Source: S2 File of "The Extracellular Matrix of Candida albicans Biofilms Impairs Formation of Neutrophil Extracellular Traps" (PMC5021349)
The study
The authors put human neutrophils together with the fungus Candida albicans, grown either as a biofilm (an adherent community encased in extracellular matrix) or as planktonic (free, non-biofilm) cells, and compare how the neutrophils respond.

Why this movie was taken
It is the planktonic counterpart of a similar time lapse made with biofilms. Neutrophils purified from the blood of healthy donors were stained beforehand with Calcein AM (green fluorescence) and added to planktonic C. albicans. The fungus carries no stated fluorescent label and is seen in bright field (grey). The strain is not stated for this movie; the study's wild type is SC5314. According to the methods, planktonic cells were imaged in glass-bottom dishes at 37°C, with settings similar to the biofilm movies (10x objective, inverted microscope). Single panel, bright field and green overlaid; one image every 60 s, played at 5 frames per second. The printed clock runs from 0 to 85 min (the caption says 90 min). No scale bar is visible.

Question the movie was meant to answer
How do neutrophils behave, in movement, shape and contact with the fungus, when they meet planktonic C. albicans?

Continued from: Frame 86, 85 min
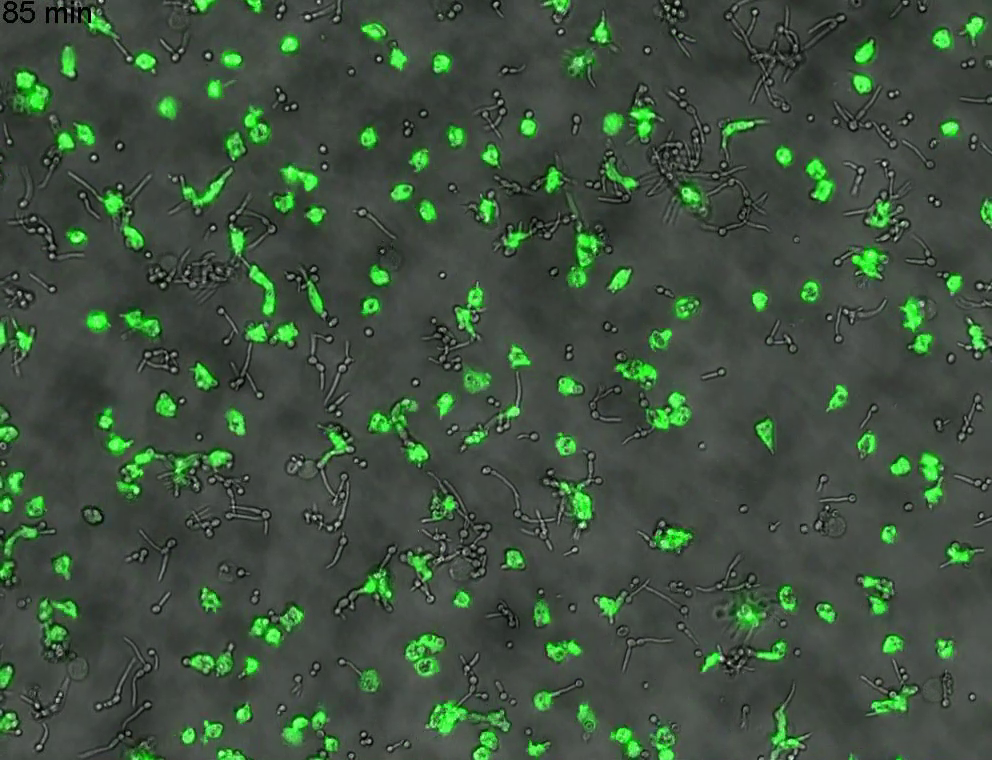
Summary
Neutrophils find free fungus by individual crawling, bind it, and wrap actin-driven membrane around it; in other work on phagocytes, Dectin-1 and CR3 gather at the site of uptake (PMC2583056). Within 2-5 min the settled cells polarised and roamed in differing directions, about half a cell width per minute. From about 7 min they covered small yeast groups, and yeast-sized gaps in their calcein multiplied and travelled with them. By 20 min some small groups were largely covered, while clumps, the rosette and filaments were gripped, pulled and stretched over but not cleared. As cells took on prey they slowed: after 57 min the typical step was under a tenth of a cell width per minute, and about three quarters barely moved. Local gatherings formed and dispersed without a field-wide swarm.

The fungus also changed. Short tubes, about one yeast diameter at 23 min on a fungus followed throughout, reached two to three by 42-48 min and about five by 84 min, creating prey harder to swallow. Calcein loss began at 14 min and accumulated, mostly after 57 min, leaving about fifteen scattered ghosts. In several, fungi appeared beside the pale remnant as the cell opened. Most neutrophils still retained calcein at 85 min, and some were recapturing exposed fungi.

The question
The movie largely answers it. Neutrophils meeting planktonic *C. albicans* change from rounded (0 min) to angular, lobed or stretched (11 and 23 min) and roam at first, then mostly settle on prey, with occasional cells still leaving and rejoining fungus. Small targets are phagocytosed: gaps move with cells (7-9 min), a rim closes on a yeast (19-20 min), and yeasts emerge from rupturing gapped cells (23, 57, 79 and 81 min). Without depth or a fungal label, uptake in any one intact cell is still inferred. Large or filamentous prey is held and spread upon (48, 85 min). The lack of swarming fits other work in which small numbers of scattered yeasts did not trigger it (PMC7184738). Killing cannot be judged, and NETs are not shown. In the companion biofilm movie, neutrophils away from the biofilm kept stepping at about their early pace to 85 min while others stretched along hyphae, so the slowing here may reflect prey loading, though the chambers differ. No neutrophil-only control appears.

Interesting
First, free fungi grow long tubes while gaps in neutrophils stay rounded, and about five yeasts freed from a ruptured cell at 57 min were round and tubeless. Uptake probably restrains germination: swarming neutrophils delay it through oxidase and myeloperoxidase (PMC7184738), and fungi engulfed by human neutrophils could not escape by hyphal growth in earlier work cited in PMC10626426. Yeasts that never germinate could instead be preferentially swallowed. Moderate confidence; track labelled fungi inside and outside neutrophils, with oxidase inhibition.

Second, neutrophils lose calcein one by one, some within a minute, some after prolonged fading, with or without visible prey, and rupture returns the cargo to the dish. Not every dim cell is dying: one oval, dim for half an hour, kept its total calcein and later compacted and brightened. Confidence is high for loss and release, low for cause; add a membrane-impermeant dye, compare neutrophils alone, and use fungi lacking candidalysin (*ece1* mutants) or unable to filament.

Third, neutrophils haul whole tube-bearing clumps. At the lower right, one moved a rosette several cell widths between 59 and 71 min and apparently lifted it out of focus, making a streaked starburst that could be mistaken for a NET; another appears in the upper field at 83-85 min. Moderate confidence that the streaks are fungal tubes; focus through the clump, and stain extracellular DNA with DNase as a control.

